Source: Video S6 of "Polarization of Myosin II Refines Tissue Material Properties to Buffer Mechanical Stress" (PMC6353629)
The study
The authors culture wing imaginal discs from late third-instar Drosophila larvae, stretch them in a custom device, and test how myosin II and its regulators, including Rho-kinase (Rok), affect the mechanics of the epithelium.

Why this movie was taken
It compares laser ablation of a single cell junction in two genotypes. Left panel ("Ctrl"): a control cell. Right panel ("Drok2"): a cell inside a clone mutant for Rok (Drok2, loss of function). Green is Arm::GFP (beta-catenin/Armadillo), which marks cell junctions; the methods call the imaged channel E-cad::GFP, but the caption says Arm::GFP. Clones were identified by lack of RFP, which is not shown here. The cut used a two-photon laser; which junction was cut and in which frame is not marked. The disc is probably not stretched, but this is not stated. Printed clock 0 to 10 sec, 18 frames; stated scan time 780 ms. Scale bar 1 µm.

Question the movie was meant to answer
How do the junctions and cells around the cut move afterwards, and is this similar or different in control and Drok2 cells?

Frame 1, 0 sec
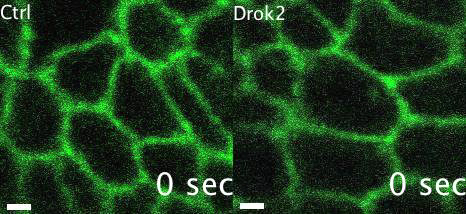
These are epithelial cells of the wing disc, held together near their apical ends by a belt of adherens junctions. Arm::GFP marks that belt: Arm (beta-catenin) binds E-cadherin and, through alpha-catenin, couples it to cortical actin. From other work, Rok phosphorylates the myosin II regulatory light chain, and the activated motors pull on this actin, so each junction carries tension balanced by its neighbours at the vertices. Cutting one junction breaks that balance. The speed at which its vertices separate reflects the tension it carried relative to the viscous drag around it, while the extent of separation also depends on tissue elasticity. Comparing control with Drok2 therefore asks how much of this tension needs Rok.

Both networks still look intact, with continuous Arm around most cells, no obvious gap, and enrichment at many vertices, so adhesion persists without Rok. Many junctions run fairly straight between vertices in both panels, as expected of edges under tension, but shape alone cannot give its magnitude. Several Drok2 cells have broader apical outlines than the control cells at a similar scale, probably because weaker apical contractility lets them spread, although normal cell-to-cell variation or entry into mitosis could also enlarge an outline. Arm does not report myosin activity, so the mechanical difference remains to be tested.

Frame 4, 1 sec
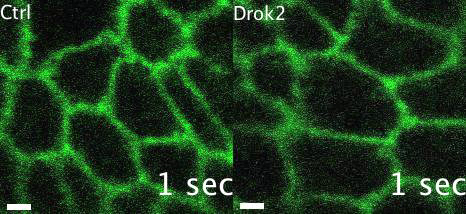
Both epithelia stay in mechanical balance over this second. In control and Drok2 cells alike, the vertices keep their positions and Arm still runs along the junctions without a new gap, so neither network shows a recoil. The long junction below the large Drok2 cell looks slightly fainter, but both its ends stay where they were, and the change is no greater than the frame-to-frame noise.

This stillness does not mean the junctions are slack. A vertex stays put whenever the pulls of its junctions and the pressures of the adjoining cells cancel, whether those forces are large or small, so a strongly contractile control network and a weaker Rok-deficient one could look equally quiet. Any myosin-driven remodelling is too slow to show here; in other epithelia, junctions usually change length over tens of seconds to minutes. The interval therefore probably serves as a pre-cut baseline, against which an abrupt separation of vertices would stand out.

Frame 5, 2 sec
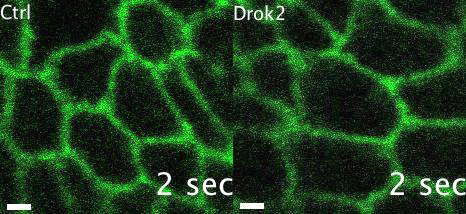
Both epithelia remain in force balance, with no recoil in either genotype two seconds in. Vertices in the control and Drok2 networks hold their positions to within the noise, and Arm still runs unbroken along the junctions between them. The long junction below the large Drok2 cell, which had looked slightly fainter, is still continuous and its two vertices have not separated, which supports reading that dimming as noise rather than a cut.

In other epithelia, a severed junction under tension retracts fastest in the first second or so, before viscous drag and the pull of neighbouring junctions slow it. The absence of any such displacement suggests that no load-bearing junction has yet been cut, although a cut junction with very little tension could also stay still. The baseline therefore probably continues, and it does not yet show whether losing Rok lowers junctional tension.

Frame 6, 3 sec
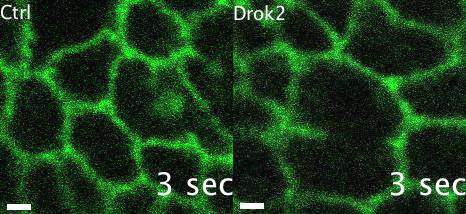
Both networks lose force balance in this interval, so the earlier frames were indeed a pre-cut baseline. The control cell loses most of the long junction it shared with its narrow neighbour, and the Drok2 clone loses the middle of the long junction below its large cell, leaving a stub of Arm attached at the left vertex. Vertices recoil outward at both ends of each severed edge, so these edges were cut rather than merely bleached. In the Drok2 clone the left vertex moves about 0.3 micron and the right about 0.4, an opening of roughly 0.7 micron; the control ends part by roughly 0.5 micron. Relative to the longer Drok2 junction, the two openings are nearly equal, about a sixth of the original length. The diffuse signal at the control cut is probably laser damage, not recruited Arm; the Drok2 cut lacks it.

The neighbouring junctions are now pulling the freed vertices apart. The Drok2 cell's border straightens where the severed edge had pulled it into a corner, another sign that this edge was under tension. Tension therefore remains without Rok, perhaps from residual myosin activity, from passive stretch, or from other kinases such as Drak, which in other Drosophila tissues overlaps with Rok in activating myosin [PMC4825652]. Arm still outlines the surrounding cells, so the damage is local. One step per genotype, with an unknown delay after each cut, cannot rank their tensions, but this pair gives no sign of a weaker first recoil in the mutant.

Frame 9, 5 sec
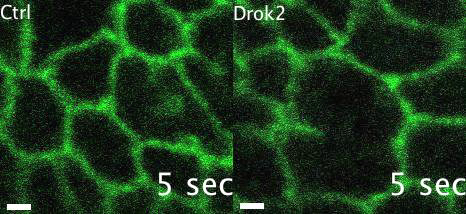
Both cut networks slow sharply after the first jump. The control ends separate by about another 0.2 micron, most of it within the first second, and then pause. The lower vertex supplies slightly more of this than the upper. The Drok2 ends separate by only about 0.1 micron, shared between the two sides, so the mutant had completed a larger share of its opening in the first step. The Drok2 field also slips slightly as a whole, which is drift rather than recoil. On the right of the large cell the severed end becomes less distinct from the neighbouring junctions, while the Arm stub on the left persists with little change in length. This slowing fits viscoelastic relaxation: the neighbouring junctions shorten slightly and rebalance, so less net force is left to overcome drag.

The diffuse signal at the control cut fades, which supports laser damage rather than Arm recruitment. Neither junction reseals, and the surrounding belts stay intact. The further control movement hints at a more sustained pull or a slower relaxation, but differences in cut timing, junction length and local geometry could also explain it. A dependence of tension on Rok is therefore still unproven from this pair.

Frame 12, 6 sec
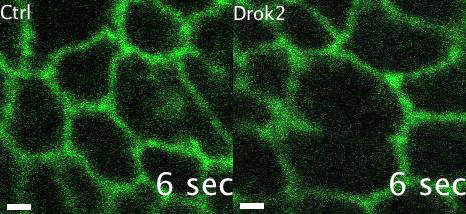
The two networks now diverge: the control opening resumes, whereas the Drok2 opening has almost stopped. The control ends part by about another 0.15 to 0.2 micron, with the lower vertex moving down by about a tenth of a micron and the upper one moving the opposite way, while junctions elsewhere in the control panel keep their lengths. This is therefore continued relaxation of the wound rather than tissue drift. In the Drok2 clone the distance between the two freed vertices changes by only a few hundredths of a micron, so the remaining junctions and cell pressures there probably nearly cancel.

A slow phase after a fast jump is expected of a viscoelastic network. In the control, neighbouring cells may also still be contracting actively, which would need myosin, but the movie carries no myosin marker. In the Drok2 clone, Arm still marks the left stub at about the same length, and the right severed end reappears as a small point on the cell's edge. Its earlier indistinctness was therefore not loss of the remnant. In the control, the diffuse signal keeps fading, as expected of laser damage. Neither gap reseals.

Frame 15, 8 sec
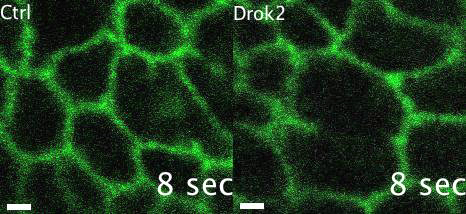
The Drok2 network stays close to its new force balance, while the control wound still creeps open. The control ends separate by a further 0.1 micron or so over this interval, slower than before, mostly because the upper and lower vertices keep moving apart along the line of the lost junction. The Drok2 opening grows by only about half as much, close to the measurement noise. The elastic part of the response is thus largely finished in both, and what remains, chiefly in the control, is slow relaxation or continued pulling by the neighbours.

Arm persists at the cut ends: a short nub stays on the lower control junction, and the Drok2 stub and the point opposite it remain in place. The adhesion complexes there have not visibly dispersed, and the stub does not clearly shorten. The diffuse control signal continues to fade, as laser damage would. Neither gap reseals, which is unsurprising, since actomyosin repair in other epithelia usually takes minutes. The late creep reports how the network relaxes rather than the tension before the cut, so any effect of Rok must be judged from the initial recoil, across many cuts.

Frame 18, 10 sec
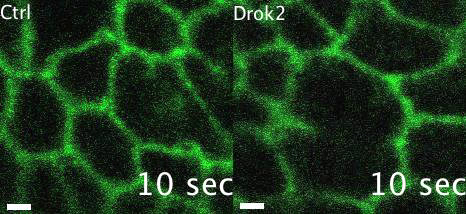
The control wound is still opening slowly at the end of the movie, while the Drok2 wound holds nearly steady. The control ends gain roughly another 0.1 micron and finish about 1.1 micron farther apart than before the cut, a third of the original junction length. The Drok2 ends gain almost nothing and finish about 0.9 micron farther apart, just under a quarter of theirs. The control network has therefore not fully reached a new balance. The short Arm nub on the lower control junction, the Drok2 stub and the point opposite it all persist, so the cut ends keep Arm and neither gap reseals. The Drok2 stub has, however, shortened by about a fifth since the cut, either by slow retraction or by loss of Arm at its tip. The faint haze at the control cut lingers without sharpening into a junction, again consistent with laser damage.

In this pair, then, both genotypes separate abruptly and slow within a few seconds, but the control keeps creeping. The Drok2 junction therefore still carried tension, and the clone's network could relax around a cut. The longer control relaxation might reflect sustained myosin-driven pulling by the neighbours, or only local geometry, and one cut each cannot decide. The similar first recoils do not prove equal tensions, which would need initial recoil speeds from many cuts.

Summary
The wing disc epithelium is a network of cells joined by adherens junctions, where Arm links E-cadherin to cortical actin. From other work, Rok activates the myosin II that pulls on this actin, and the pulls balance at the vertices. From 0 to 2 sec both genotypes held that balance, with continuous Arm and stable distances between vertices. Between 2 and 3 sec, in a single frame step, one long junction lost most of its Arm in each panel: in the control, the edge shared with a narrow neighbour; in the Drok2 clone, the edge below the large cell. The freed vertices jumped apart, by about 0.5 micron in the control and 0.7 in Drok2, so both edges had carried tension. Both then slowed, as viscoelastic relaxation predicts. The Drok2 opening had nearly levelled off by 5 to 6 sec and ended near 0.9 micron, whereas the control opening kept creeping to about 1.1 micron at 10 sec. Neither gap resealed, and surrounding junctions stayed intact. The haze at the control cut, probably laser damage, faded.

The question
Partly answered. Cut ends separate in both genotypes, abruptly at first and then slowly, without reclosure. The first recoil is similar once scaled to junction length, about a sixth of it in each, so this pair gives no sign of a weaker recoil without Rok. A Drok2 junction can therefore bear tension, and its neighbours can relax around a cut. The later phase differs: the control reaches an opening of about a third of the junction and is still moving, while Drok2 stops just under a quarter. The movie cannot show whether the tensions are equal or whether Rok causes the later difference. It has one cut per genotype, the Drok2 junction is longer (about 4.1 against 3.3 micron), and most of the fast recoil falls between two frames. The printed clock and stated scan time also disagree, so initial speeds are unreliable.

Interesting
1. Drok2 keeps a straight Arm stub at the left cut end, about 1.6 micron from the vertex after the cut and still about 1.3 micron at 10 sec, while the control keeps only short nubs. Weak myosin may fail to collapse the remnant quickly, or the laser may have cut off-centre. Low confidence; repeat mid-junction cuts with membrane and myosin markers, measuring stub length.

2. The Drok2 border to the right of the cut straightens in the first frame after the cut, its corner opening as the inward pull disappears. Tension in the severed junction is the likely cause, with moderate confidence, though changed cell pressure could contribute. Force inference from pre-cut angles could be compared with recoil in many cuts; in the fly notum the two agree fairly well [PMC6787039].

3. The control wound keeps opening at roughly 0.06 micron per second from 5 to 10 sec, about three times faster than Drok2. Sustained myosin-driven pulling by the neighbours could explain it, but so could local geometry or a greater extent of laser damage. Low confidence; follow many cuts for longer and compare the slow phase with and without Rok.

4. Some Drok2 cells have broader apical outlines than control cells before the cut. Weaker apical contractility is possible, but mitotic rounding or a cytokinesis defect, since Rok acts in division, could also enlarge them. Low confidence; measure area, height, nuclear number and phospho-histone H3 inside and outside clones.

